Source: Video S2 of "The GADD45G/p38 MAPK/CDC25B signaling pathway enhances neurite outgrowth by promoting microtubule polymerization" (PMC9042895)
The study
The authors grow neural stem/progenitor cells from human induced pluripotent stem cells, differentiate them into neurons, and test whether GADD45G, p38 MAPK and CDC25B signalling affects neurites.

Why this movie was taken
Earlier experiments used mixed populations from plated neurospheres, so effects on already differentiated neurons could not be separated. Here single progenitors were differentiated; on day 5 after induction RK-682, a phosphatase inhibitor reported to prevent tyrosine dephosphorylation of p38, was added and cells were followed by time-lapse for 48 h. Single panel, greyscale transmitted light (phase-contrast appearance; the mode is not stated), no fluorescent marker. The strip below the image is blank. Frame interval, dose for this experiment and iPSC line (201B7 or 414C2) are not stated. No clock or scale bar is visible in the frames supplied.

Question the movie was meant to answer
After RK-682 is added to differentiated neurons, do their neurites change over 48 h, and if so how?

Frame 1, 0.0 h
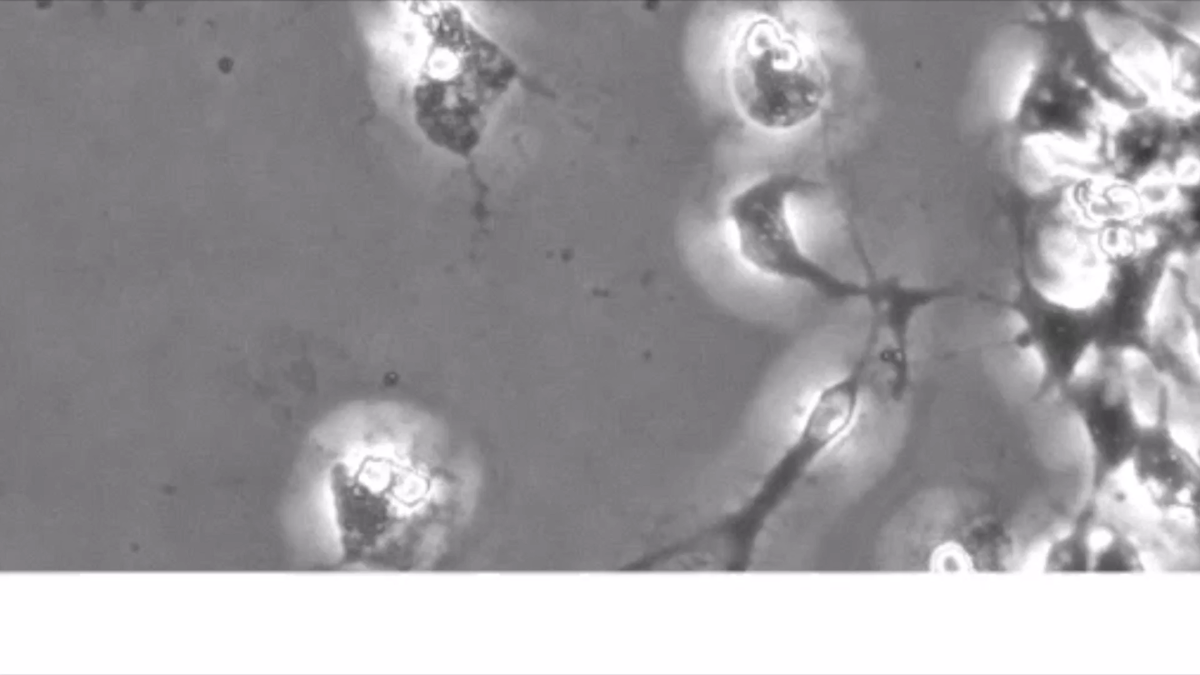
These are young human neurons, five days after single iPSC-derived progenitors were induced to differentiate, at the stage when they build neurites. Each neurite is a microtubule-supported extension whose actin-rich growth cone explores the substrate; it lengthens, branches or retracts according to how the two cytoskeletons are balanced. p38 MAPK is one kinase that can shift that balance. It is active when phosphorylated on a threonine and a nearby tyrosine, and phosphatases switch it off. RK-682 should therefore prolong p38 activity, although it also inhibits other phosphatases, reportedly including CDC25B, so a neurite response alone would not identify the target.

At the start, the culture already has polarized cells and a sparse network. Beside the cell cluster, one cell with a curved soma sends out a thick process that splits into several branches, one reaching toward the cluster, and fine neurites from neighbours meet it at the branch point. A spindle-shaped cell below extends processes from both ends. Other cells are isolated, compact and granular, with short processes or none visible; they may be less differentiated or unhealthy, and without a marker not every cell can be called a neuron. This frame is the baseline, so it shows no drug response yet.

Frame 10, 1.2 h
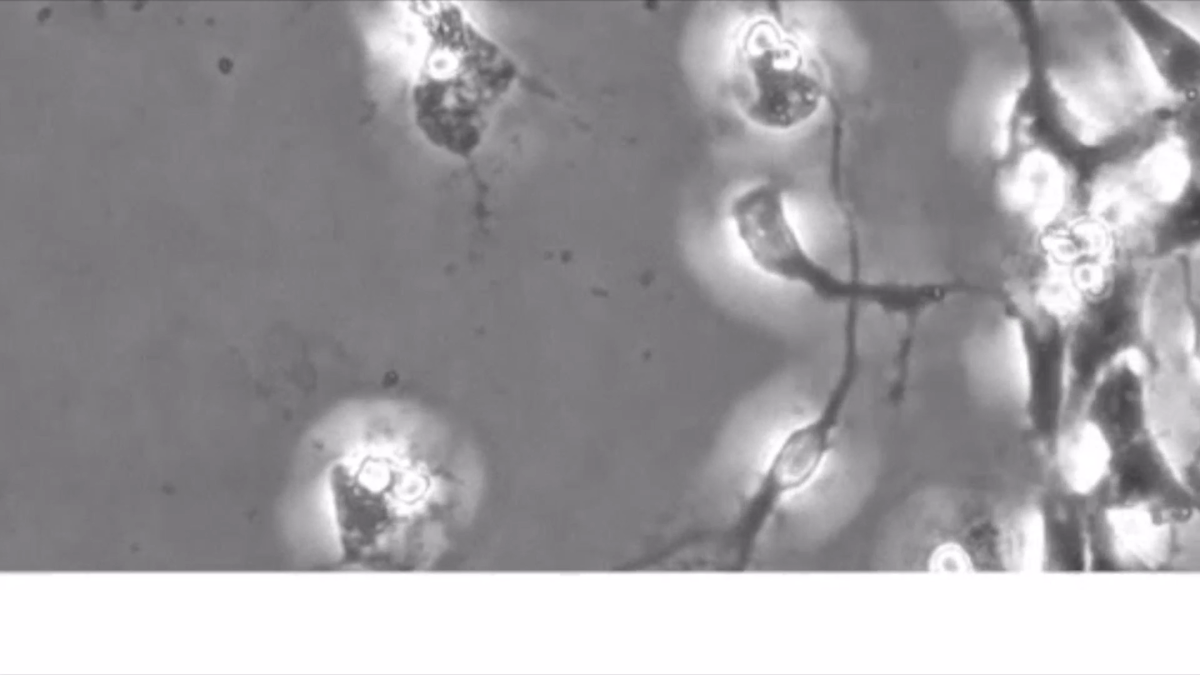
The neurons are remodelling rather than withdrawing. The spindle-shaped cell's upper process goes from faint to robust, and by 1.2 h a continuous neurite crosses the curved cell's process and reaches the granular cell above. A thin neurite already lay on that route, so the process may have advanced along it or thickened as microtubules and cytoplasm filled it. Meanwhile its soma slides away along the opposite process, probably by motor-driven translocation of the nucleus.

The curved cell withdraws the small protrusion on its soma and thins its downward side branch, while keeping and consolidating the process toward the cluster. This looks like selection among competing branches. I would revise the earlier "branch point": part of it was neurites crossing.

Cluster cells also elongate and rearrange, whereas the isolated granular cells barely change, consistent with poor health or low motility. Such remodelling is normal in young neurons, so it cannot yet be attributed to RK-682.

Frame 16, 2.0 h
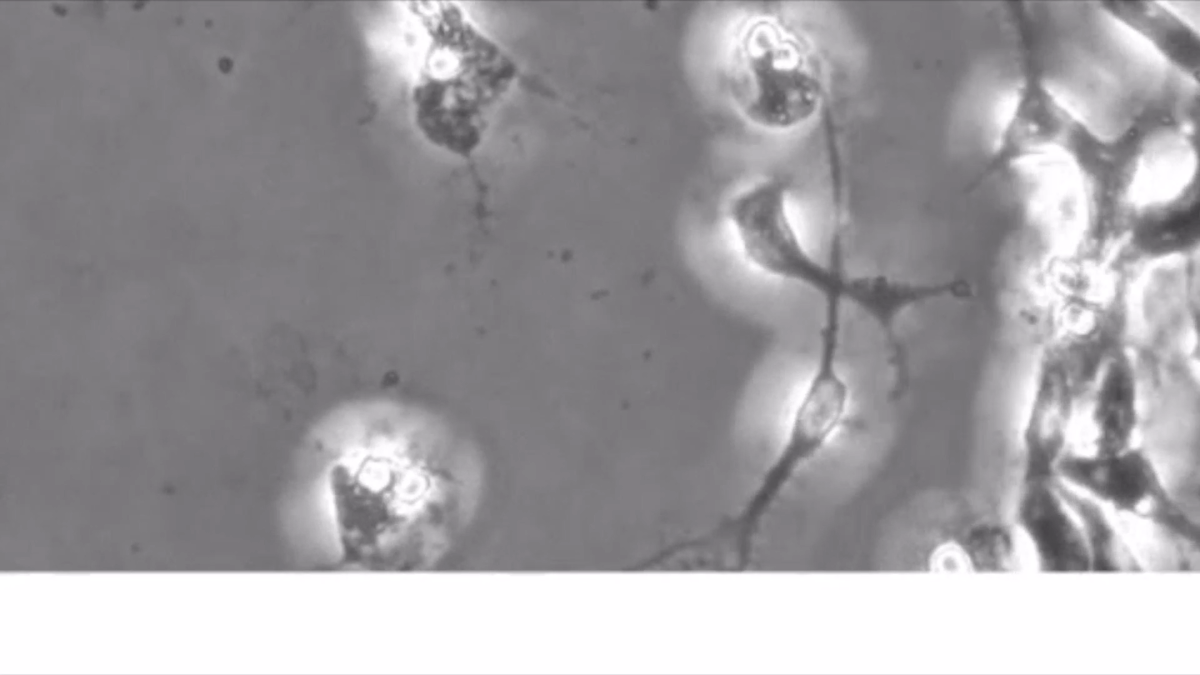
The curved cell has lost its link with the cluster. The process that spanned the gap now ends in a small knob short of the cluster, whose near edge has also reshaped and drawn back. Its tip probably detached as adhesion failed or the cluster pulled away. Consistent with released tension, the formerly straight process bends at the side branch and cytoplasm gathers there in a ruffled swelling. The knob then holds nearly still, so this is limited withdrawal; it could be a retraction bulb or a collapsed growth cone. Since the side branch persists, my idea that the cell was selecting the cluster-directed branch is weakened.

The spindle-shaped cell reverses, moving its soma toward the crossing while the process ahead straightens and its trailing process stays attached. This suggests its soma can be hauled either way between anchored processes. A cluster cell also extends a fine new protrusion. Loss and growth thus coexist, with no uniform response attributable to RK-682.

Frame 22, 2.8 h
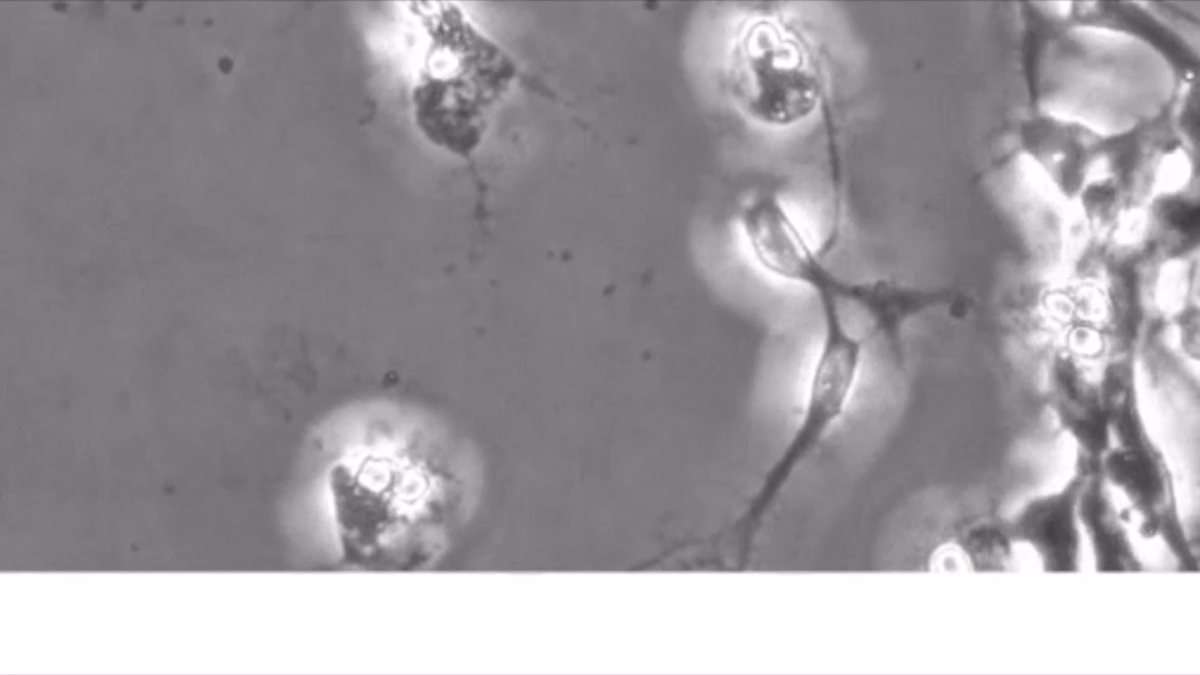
The two neurons are drawing together, and the crossing now behaves like a mechanical attachment. From about 2.4 h the spindle-shaped cell's soma keeps advancing toward it, while the curved cell's soma slides down its own process and narrows. The neurite to the granular cell loses its straight line and bows into the curved cell's process. Tension on that segment has probably fallen, with pulling now transmitted between the two neurons. My earlier reading of one continuous neurite is less secure, since two neurites may meet here.

The spindle-shaped cell also puts out a fine lateral protrusion that appears to reach the curved cell's swelling by 2.8 h. The curved cell's downward branch shortens, whereas its knob-ended process keeps nearly its full length, so detachment has not led to continued withdrawal.

The cluster cell's protrusion thickens and extends by 2.4 h, then largely retracts as neighbouring cells rearrange. Such rapid probing suggests active cytoskeletal turnover, but without the control it cannot be assigned to RK-682.

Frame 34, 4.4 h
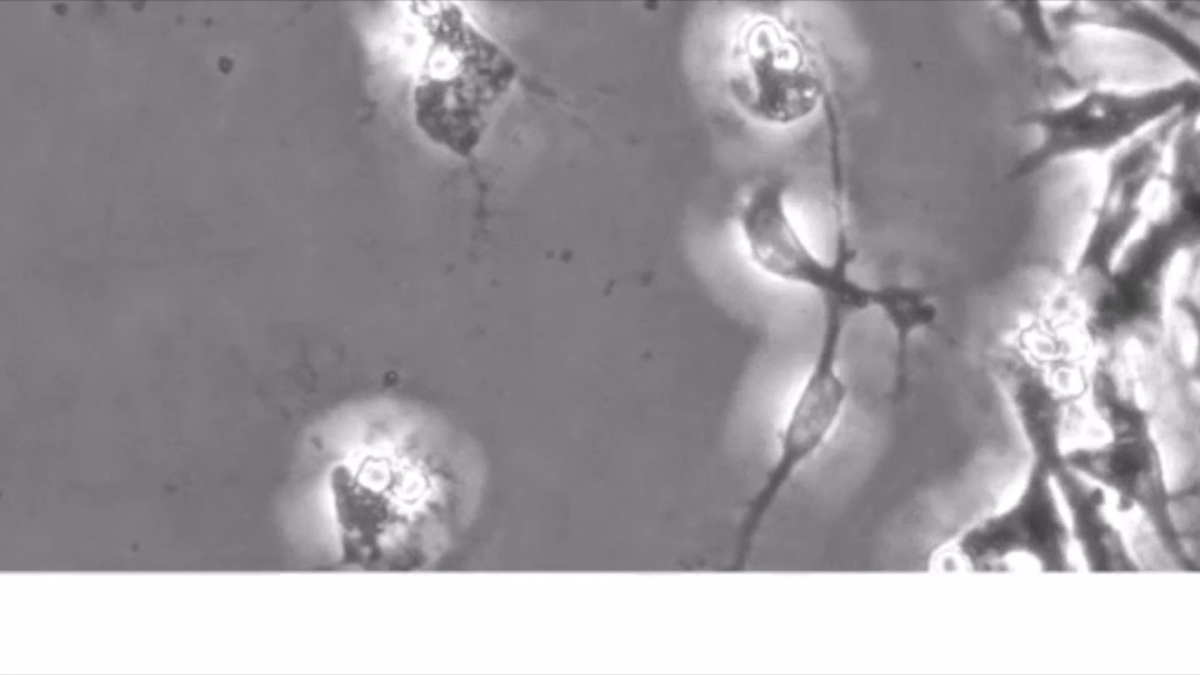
The curved cell's knob-ended process does collapse after all, which overturns my view that withdrawal had stopped. By 3.3 h its end is drawn back into the swelling, leaving a blunt, ragged mass. A very fine strand then runs from this mass toward the cluster and is intermittently visible through 4.4 h. It could be a retraction fibre, a new filopodium or a protrusion from a cluster cell. The downward branch is absorbed too, yet a slender process projects there again by 4.4 h, so the tip can still grow after retracting.

The spindle-shaped cell's soma stays near the crossing until about 4.1 h, then slides back along its trailing process, whose side branch has disappeared. The neurite to the granular cell straightens and visibly rejoins the crossing, consistent with renewed tension along that route.

In the cluster, one cell withdraws its protrusion, then elongates with a forked leading end into open space. Retraction and regrowth still coexist, so no drug effect can be separated out.

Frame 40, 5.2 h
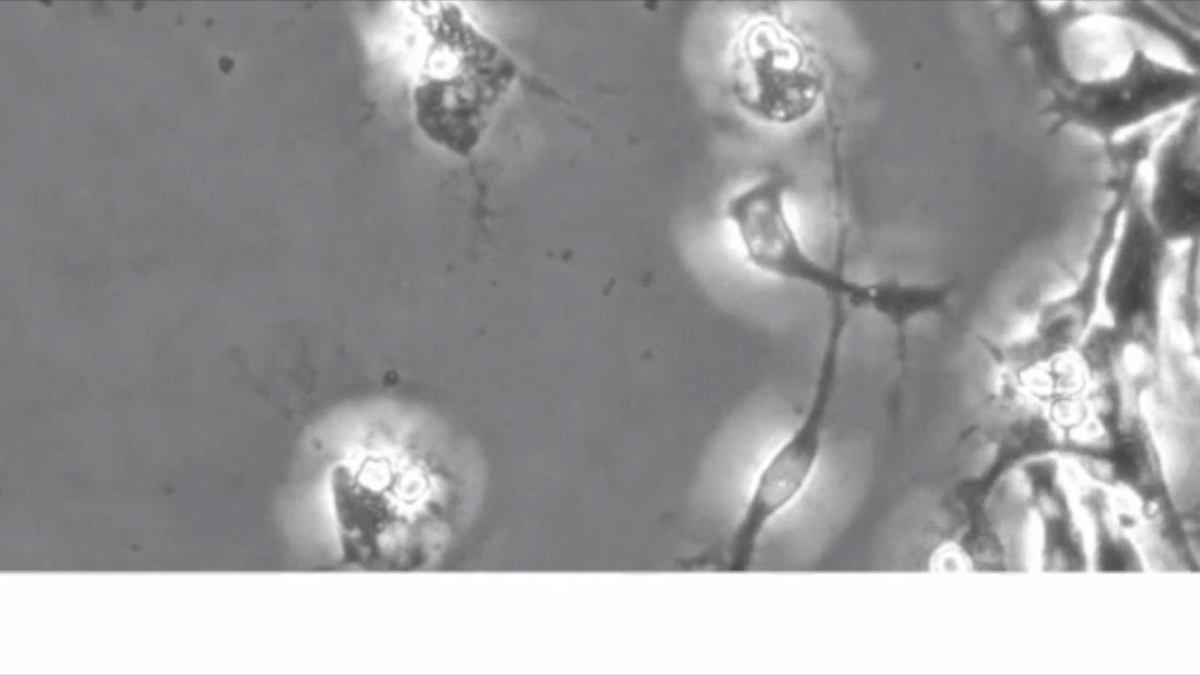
The curved cell is rebuilding its collapsed tip into a growing front. By 4.8 h the fine strand is continuous from the swelling to a tapered protrusion on the cluster edge, making it a real bridge rather than a stray filopodium, though its owner is unclear. By 5.2 h the bridge is fainter, while the ragged mass has stretched toward the cluster and ends in fine forked projections. Actin-driven protrusion, with microtubules and cytoplasm following, would explain this. The downward branch also lengthens as a thin thread.

Both somata move away from the crossing, and the curved cell's process thins behind its swelling. The neurite to the granular cell stays straight but becomes thin and faint by 5.2 h, so stretching or cytoplasm draining out is likely. This favours filling over new growth for its early thickening.

In the cluster, the fork-ended cell shortens its leading process into a broad, spiky front, and its neighbours reshape. Nothing here shows a uniform drug response.

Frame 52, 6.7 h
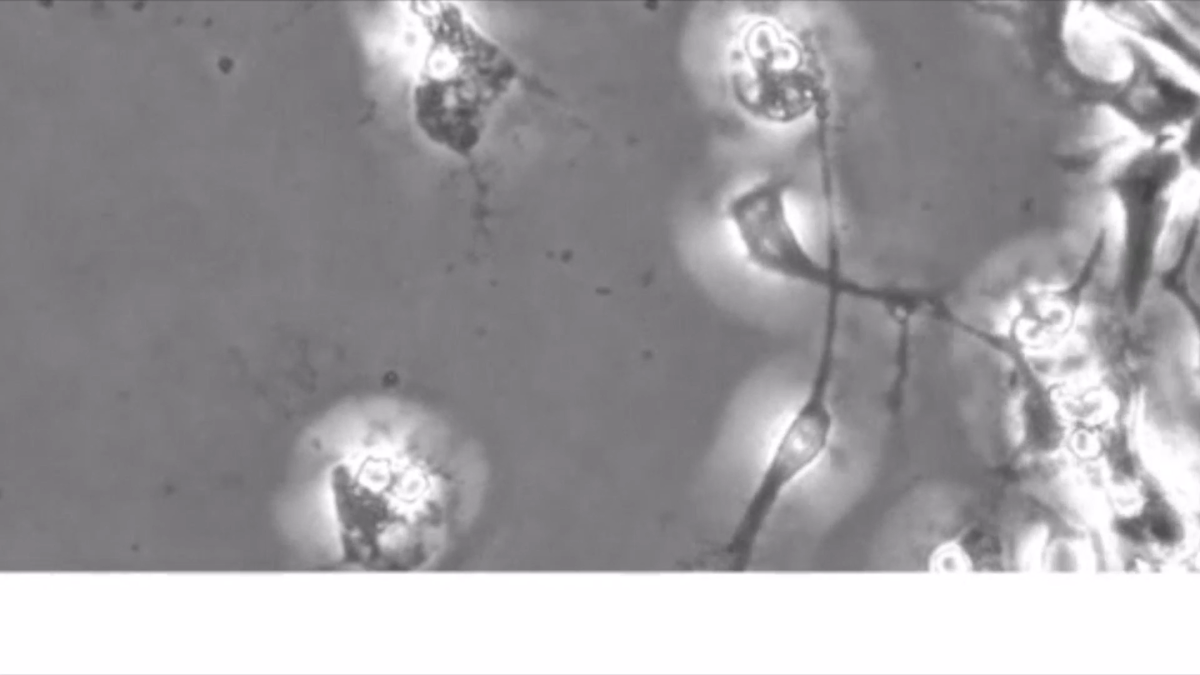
The curved cell is joined to the cluster again. Its forked front first shrinks to a compact knob by 5.7 h, when a faint strand slants from its downward branch toward the cluster. By 6.0 h a straight, solid process spans the gap. It is initially thicker at the cluster end, so a cluster cell may have supplied part of it, and regrowth from the curved cell alone now looks less likely. By 6.7 h the swelling has flattened into the process, consistent with cytoplasm draining into the bridge and tension drawing it out. The downward branch persists.

The neurite to the granular cell also refills: a small bulge appears just above the crossing at 6.5 h, and by 6.7 h the whole length is thick. This resembles the growth-cone-like waves described along other neurites and strengthens the filling interpretation. The spindle-shaped cell's soma moves back toward the crossing.

Cluster cells withdraw an arched process and separate in places. Connections thus still form as others are lost, with no sustained, drug-attributable change.

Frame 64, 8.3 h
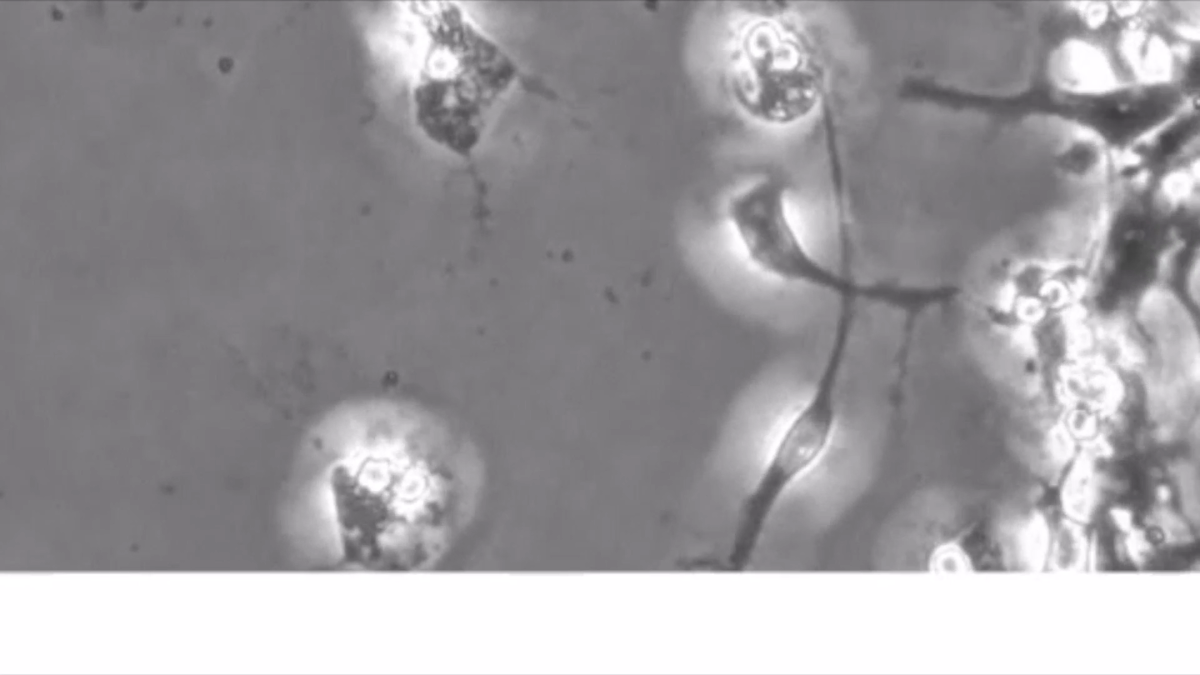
The reconnection between the curved cell and the cluster proves transient. The bridge first strengthens, becoming a thick, straight process by 7.5 h. Meanwhile the crossing is drawn toward the cluster and the neurite to the granular cell bends with it, so the bridge probably carried tension. By 8.1 h it parts near the curved cell's former swelling, leaving a fine remnant and a stub on the cluster. By 8.3 h that stub has largely withdrawn, while the curved cell keeps a short, tapered tip. Withdrawal toward both sides supports a bridge built partly by a cluster cell. The crossing does not spring back, so adhesion or other neurites may hold it. The downward branch thins but persists, and the neurite to the granular cell thins again above the crossing, so its refilling was temporary.

Between 7.3 and 7.5 h a cluster cell sends a thick process into open space, which then lengthens more slowly and slims. Its girth suggests a leading process filled with cytoplasm. Strong outgrowth beside local loss still argues against uniform withdrawal.

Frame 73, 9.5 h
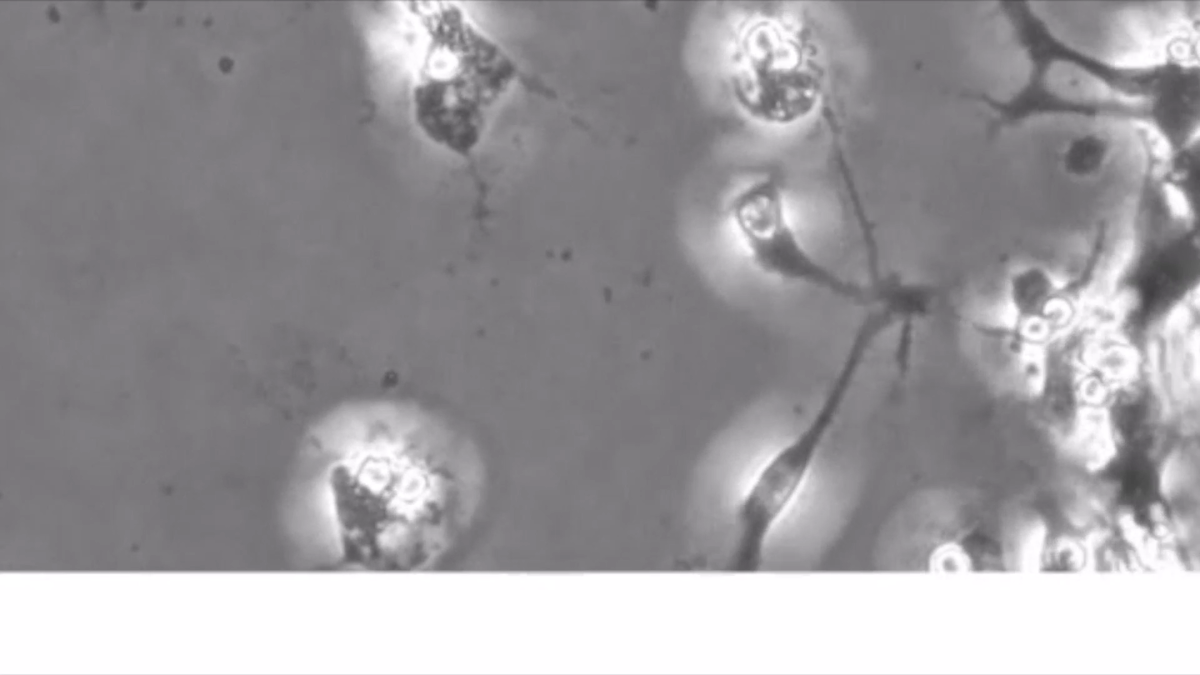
The curved cell completes another cycle of attachment and loss, but its soma also begins to change in a way that suggests damage. A thick process spans the gap again by 8.7 h, while the downward branch nearly disappears, perhaps absorbed into it. At 9.1 h the bridge is a thin strand from a frayed swelling and a short downward branch reappears; by 9.5 h the bridge has parted, leaving a ragged mass and a fine stub on the cluster. Over the same images a refractile, vacuole-like body forms in the soma: absent at 8.7 h, distinct at 9.1 h and brighter at 9.5 h, with the remaining cytoplasm crowded toward the process. Vacuolation at the start of degeneration would explain this, so the last break may not be ordinary probing.

The neurite to the granular cell and the spindle-shaped cell's process now converge beside the ragged mass, nearer the cluster, even though the bridge is lost. That weakens my idea that bridge tension alone displaced the crossing; adhesion at the mass may hold it. The spindle-shaped cell's soma moves away, and its leading process straightens.

The cluster cell's long process shortens into a fine fork by 9.5 h, while its second branch persists. This withdrawal is local, and a drug effect cannot be inferred.

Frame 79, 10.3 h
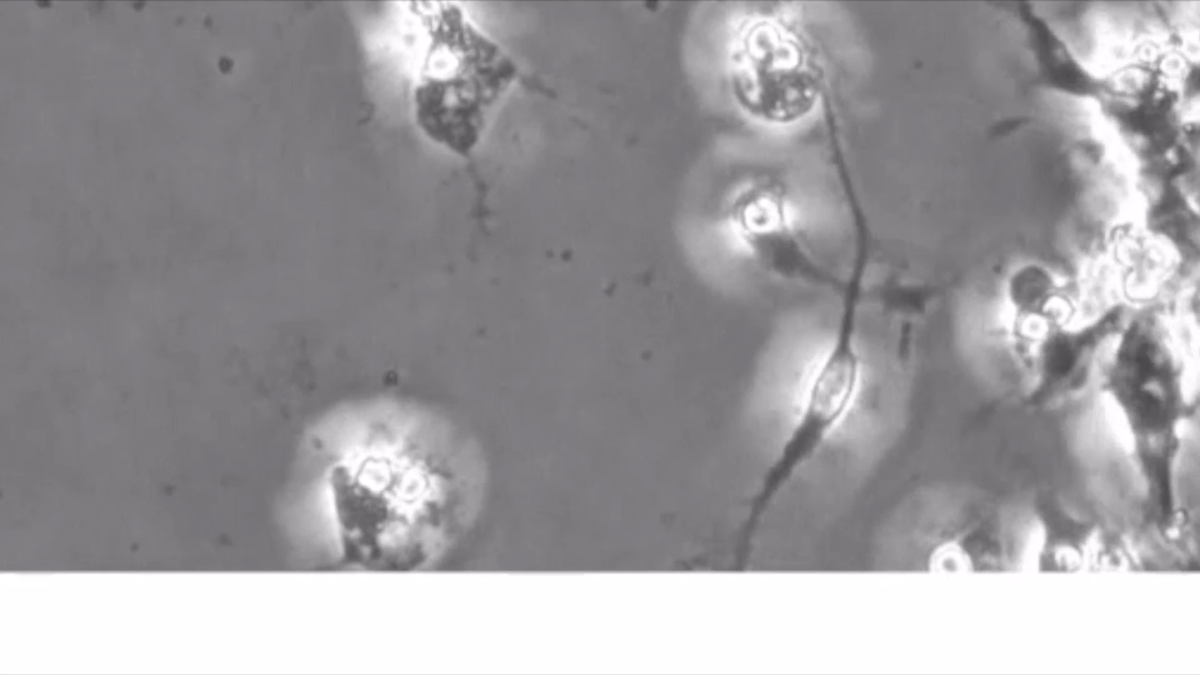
The spindle-shaped cell's process slips free of the curved cell's ragged tip, and its soma advances toward the crossing. By 10.3 h its process and the neurite to the granular cell form one smooth, thick line that crosses the curved cell's process nearer that cell's soma. Separate images are about 24 min apart, so how abrupt the release was cannot be judged. The ragged mass stays put, while its link to the crossing neurite proves to be a releasable adhesion. This again favours one continuous neurite over two meeting ends. Cytoplasm moving forward with the soma probably thickens it.

The curved cell is probably degenerating rather than remodelling. The refractile body in its soma becomes a bright ring by 9.9 h, the cell contracts around it, its process fades, and the downward branch has parted from the ragged mass by 9.9 h. The stillness of the mass may therefore be that of an adherent remnant.

In the cluster, the forked cell loses its lower branch, leaving an isolated fragment, possibly its detached tip. Farther down, another cell elongates. Loss and extension still coexist, without an identifiable drug effect.

